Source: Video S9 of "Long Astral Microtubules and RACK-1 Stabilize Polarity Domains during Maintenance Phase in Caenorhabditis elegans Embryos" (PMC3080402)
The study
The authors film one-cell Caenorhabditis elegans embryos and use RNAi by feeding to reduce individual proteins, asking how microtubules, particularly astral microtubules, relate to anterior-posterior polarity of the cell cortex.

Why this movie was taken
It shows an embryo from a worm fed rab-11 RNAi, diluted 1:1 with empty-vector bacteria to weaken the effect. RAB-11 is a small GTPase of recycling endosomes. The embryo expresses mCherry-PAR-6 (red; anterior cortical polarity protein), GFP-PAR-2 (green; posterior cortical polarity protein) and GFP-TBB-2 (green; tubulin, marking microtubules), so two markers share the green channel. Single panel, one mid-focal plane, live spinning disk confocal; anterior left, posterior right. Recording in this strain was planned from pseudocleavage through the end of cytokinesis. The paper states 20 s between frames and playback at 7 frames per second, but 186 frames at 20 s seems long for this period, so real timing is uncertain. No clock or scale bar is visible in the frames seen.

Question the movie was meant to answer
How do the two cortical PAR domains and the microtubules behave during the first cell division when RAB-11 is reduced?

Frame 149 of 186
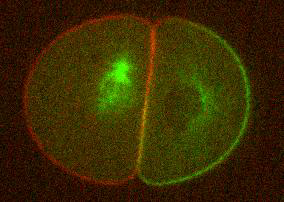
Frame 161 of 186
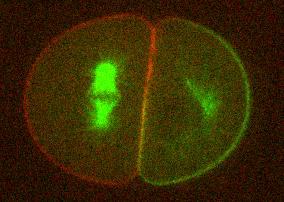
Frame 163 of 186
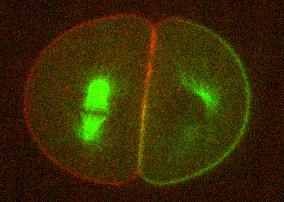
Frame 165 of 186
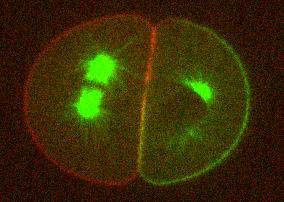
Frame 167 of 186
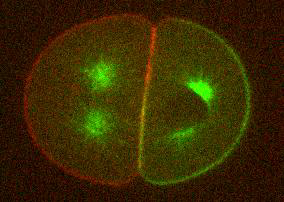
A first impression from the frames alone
P1 stays in prophase for at least 43 frames after AB breaks down its nucleus. Seen: AB's nucleus loses contrast near frame 143. AB then builds a spindle, elongates it and folds inward, while P1 keeps a dark nucleus with bright centrosomes to frame 186. Known: P1 normally enters mitosis only about two minutes after AB. At the stated 20 s interval the lag here exceeds 14 minutes, although AB is only about 15% larger in this plane. Inference: size alone is unlikely to explain it. P1 may be held by a checkpoint, for example from extra or damaged DNA, or by light damage, or an exaggerated polarity effect.

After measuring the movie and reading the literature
Posterior cell lags far behind its sister
In one RAB-11-depleted worm embryo that also showed a third pronucleus-like body, the posterior daughter cell still had a closed nucleus when its sister was starting to divide in two, a lag several times the published normal, from a cause this movie cannot test.

What is missing comes first. One rab-11(RNAi) embryo was filmed, no control runs to the same stage, and there is no DNA or checkpoint marker. The delay can be measured; its cause cannot be tested here.

Normally AB enters mitosis first and P1 divides about two minutes later. In this embryo (1 of 1) that stagger became large. A closed nucleus excludes free tubulin, so nuclear over cytoplasmic signal reports envelope breakdown. The measure catches the zygote's breakdown at frames 42-43 and AB's at 142. P1 stays at 0.54-0.75 to frame 186 and never nears 1. Bright separated asters flank its dark nucleus while AB passes through anaphase and begins to furrow. The lag is at least 44 frames, with no measured end.

The frame interval is doubtful, but the conclusion does not rest on it. The lag is at least 0.44 of the zygote-to-AB interval. A two-minute lag needs frames under 3 s apart, making breakdown to furrow in the zygote about one minute, where the figure stamps 7:20 against 7:00 in control. Area differs by only 12-14%, so size alone is unlikely.

The first reader's guess of extra or damaged DNA gains partial support. A third small pronucleus-like body travels with the other two at frames 8-28. Daughter nuclei reform lobed or paired, and P1 shows a second small body at about frames 128-144. The same detector found no third body in control S7 or in S13, but gave ambiguous patches in S8 and S12. That the bodies hold DNA is inference.

Three results cut against a simple P1 checkpoint. AB mitosis is slow too: the poles start to part about 20-22 frames after breakdown, against 13 in the zygote. The lag exceeds what published UV-C damage gives. And the zygote's own mitosis ran on time.

P1 is known to respond more strongly than AB to replication stress, so a checkpoint after an abnormal first division remains the best guess, at about 45%. Light damage follows at 30%: control S7 ends after cytokinesis and rack-1 S8 a few frames after AB breakdown. A direct role of RAB-11 has little support.

The source paper stops at the first furrow. Figures 4 and 5 and the text do not mention the delay or extra nuclei. This is an unreported event in one embryo and a new case of a known P1-biased delay. Deciding tests are equal-length controls, a histone marker, more embryos sorted by pronuclear number, and chk-1/atl-1 co-depletion.

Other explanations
1. Light damage or general decline, 30%. For: 186 two-colour exposures, slow AB mitosis, no control as long. Against: the third body is present from frame 8; signal loss is modest (green 55.7 to 42.4, red 64.5 to 55.9). It could act through the same checkpoint.
2. RAB-11 loss acting directly on mitotic entry, envelope or PAR/PLK-1/cyclin partition, 15%. For: the treatment; incomplete polarity establishment reported; PLK-1 and cyclin B3 favour AB. Against: PAR-2 and PAR-6 look well partitioned by the two-cell stage; P0 and AB envelopes break down. One embryo.
3. Timing artefact with a normal 2-min lag, <5%. Needs <=2.7 s per frame, which makes P0 NEBD to furrow (22 frames) about 1 min. At about 11 s per frame (my estimate) the lag is still about 8 min. A local change of interval late in the movie cannot be fully excluded.
4. P1 envelope open or nucleus out of focus, about 3%: excluded for frames 168-186 by contrast and absent spindle; weaker for 147-165.
5. Cell size alone, about 2%: area ratio 1.12-1.14.

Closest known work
Nearest opened: PMC5058509: HU or UV-C lengthens interphase more in P1 (UV-C index 1.23) than in AB (1.12). Same: P1-biased delay. Differs: applied stress, ATR pathway tested, no RAB-11, milder for UV-C.
PMC2660272 (opened): div-1(RNAi) and clk-2 delay early divisions, rescued by atl-1/chk-1 depletion; P1 is said to be particularly affected. Differs in cause and has genetic proof.
PMC7859328 (opened): normal lag about 2 min, through ATL-1/CHK-1, PLK-1 and cyclin B3.
PMC13104992 (abstract only): stronger spindle checkpoint in germline cells, but within mitosis.
PMC4033775: not readable.
Left as new: only the occurrence of a long P1 lag in one rab-11(RNAi) embryo with extra nuclear bodies. Four searches showed no report of it, within open papers' titles and abstracts.

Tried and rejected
A first contrast script took the darkest point in a wide box and failed its positive control (no P0 NEBD). Replaced by the tracked local measure, which detects P0 and AB NEBD. Threshold segmentation of AB failed because spindles and dark cytoplasm interfere; only P1 areas and cell areas are used. The dark-body detector also marks merged pronuclei as one body and yields ambiguous patches in S8 and S12, so it supports but does not prove the extra pronucleus. The fixed spot at (93,57) was dropped as a micronucleus because S7 has a similar one.

